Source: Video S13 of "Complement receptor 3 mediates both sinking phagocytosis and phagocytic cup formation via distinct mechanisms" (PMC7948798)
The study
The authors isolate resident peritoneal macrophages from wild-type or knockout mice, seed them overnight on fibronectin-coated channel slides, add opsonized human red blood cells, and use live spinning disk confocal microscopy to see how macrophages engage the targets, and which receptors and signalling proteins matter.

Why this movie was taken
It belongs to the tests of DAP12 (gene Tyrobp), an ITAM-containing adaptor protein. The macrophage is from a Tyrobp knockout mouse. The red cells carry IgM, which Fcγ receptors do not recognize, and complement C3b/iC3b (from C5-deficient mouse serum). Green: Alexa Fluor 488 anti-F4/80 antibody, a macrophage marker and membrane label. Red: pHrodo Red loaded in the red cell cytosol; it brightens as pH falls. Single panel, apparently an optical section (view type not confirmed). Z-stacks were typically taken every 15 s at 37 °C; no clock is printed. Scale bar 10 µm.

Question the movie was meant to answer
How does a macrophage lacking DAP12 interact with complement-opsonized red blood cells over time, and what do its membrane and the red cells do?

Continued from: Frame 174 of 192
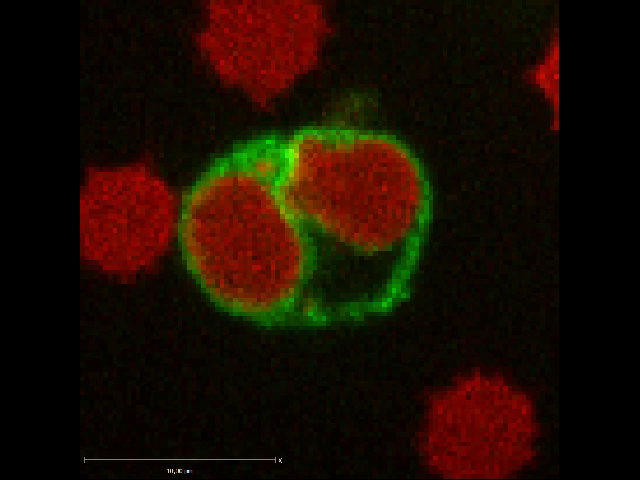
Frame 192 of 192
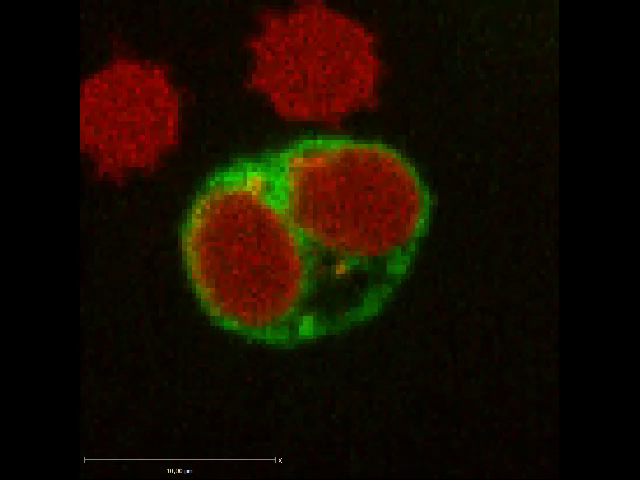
The DAP12-deficient macrophage ends with both targets as compact, F4/80-ringed bodies. Over about 90 s the second lost its remaining notch and became a smooth oval, consistent with relaxed constriction and elastic recoil, while the outer flap faded.

Distinct pHrodo-positive spots, about 0.5 µm across, appeared beneath the second target midway through, in the F4/80-poor interior, and one persists beside F4/80 signal, as bright as a main body. The spot between the targets stays about one and a half times as bright as either, and a brighter patch lies along the second target's upper inner edge. These could be pinched-off fragments in acidifying vesicles; a focal shift could bring them into view, since the macrophage's lower border also broadened, but would not make them this bright. The main bodies stay dim, so sealing and bulk acidification are unproven.

The free cell beside the first target moved off; another came within about 0.5 µm of the second without provoking a lip.

Across roughly 16 min, this cell captured, wrapped, squeezed and apparently drew in two targets without DAP12. Other work indicates that either DAP12 or FcRγ can support cups on complement-coated targets (PMC8191298), so FcRγ may compensate; efficiency requires comparison with wild-type cells.

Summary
Macrophages probably capture C3b/iC3b-coated red cells mainly through CR3, use actin to extend membrane and actomyosin to constrict it, then seal and acidify the phagosome. This movie shows the membrane and targets, not those molecules. Times assume 15 s per distinct image, each repeated for three frames.

The DAP12-deficient macrophage touched its first target by about 0.7 min, began a cup by 1.2 min, and ringed it in this plane by 2 min. The ring then reopened. By 3.5 min the target was a dumbbell, part inside the cup and part squeezed out. Lips advanced, withdrew and re-advanced over the outer lobe until about 7.5 min. The lobe began to empty inward from about 6.5 min and was drawn in by 9 min.

The second target attached by 1.7 min, dented the macrophage by 5 min and was squeezed by 6 min. Its outer lobe was mostly wrapped by 12 min and drawn in by 13 min. By 16 min both targets were smooth ovals within F4/80-labelled borders.

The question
The movie answers partly. It shows clearly that one macrophage lacking DAP12 can capture complement-coated red cells, raise lips and cups, squeeze targets and apparently draw them in. Frames 9–24 show contact and first wrapping, 42 and 75 show squeezing, 84–105 and 144–159 show the outer lobes being wrapped and moved inward, and 192 shows the outcome.

It does not prove sealing, since closure above and below the plane is unseen. Bulk acidification is also unproven. Between frames 48 and 162 the first target lost about a third of its pHrodo signal and the second nearly half, while a free cell that probably stayed in view lost about a quarter. Bleaching thus accounts for much of the dimming and no bulk rise emerges, though light lost deeper in the cell could hide a small one. Engulfed targets in Videos S9 (Syk knockout) and S12 dimmed too, so absence of a rise is weak evidence against sealing. One cell without a matched wild-type section cannot show whether efficiency is normal, or whether FcRγ compensates; other work indicates that either adaptor can support complement cups (PMC8191298).

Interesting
1. Wrapping is reversible and alternates with squeezing. Both targets formed a waist, then their outer lobes were wrapped before moving inward. The first lobe shrank as the inner part grew, which supports real transfer. Rim contraction may push a soft cell out until a second lip captures the remainder. The Syk-knockout cell in Video S9 also waists its target, wraps the outer part and retracts an F4/80-labelled flap, so this sequence is not peculiar to DAP12 loss; constriction occurs in Fc receptor uptake too (PMC8585483). I am confident of the shapes, moderately of the mechanism. Test with labelled actin and myosin II, myosin inhibition, stiffened red cells and full z-stacks.

2. The F4/80-rich mass beside the first target thinned as the cup grew (frames 1–42), by more than the surrounding membrane faded. It may be a membrane reservoir spent on wrapping. Confidence is low, because it could move out of plane or be internalized antibody. Test by volumetric measurement, with surface-quenched antibody and a second membrane dye.

3. Small pHrodo-positive spots appeared inside the cell near the targets (frames 54–99, 132–153 and 165–192) while the main bodies stayed dim. One F4/80-labelled spot gained pHrodo between frames 78 and 87, and late spots matched or outshone the main bodies, which a focal shift alone would not explain. Fragments may be nibbled off and acidified before the whole target. Confidence is low to moderate, since pinching was not seen. Test with a pH-insensitive red-cell label, bafilomycin and faster volumetric imaging.

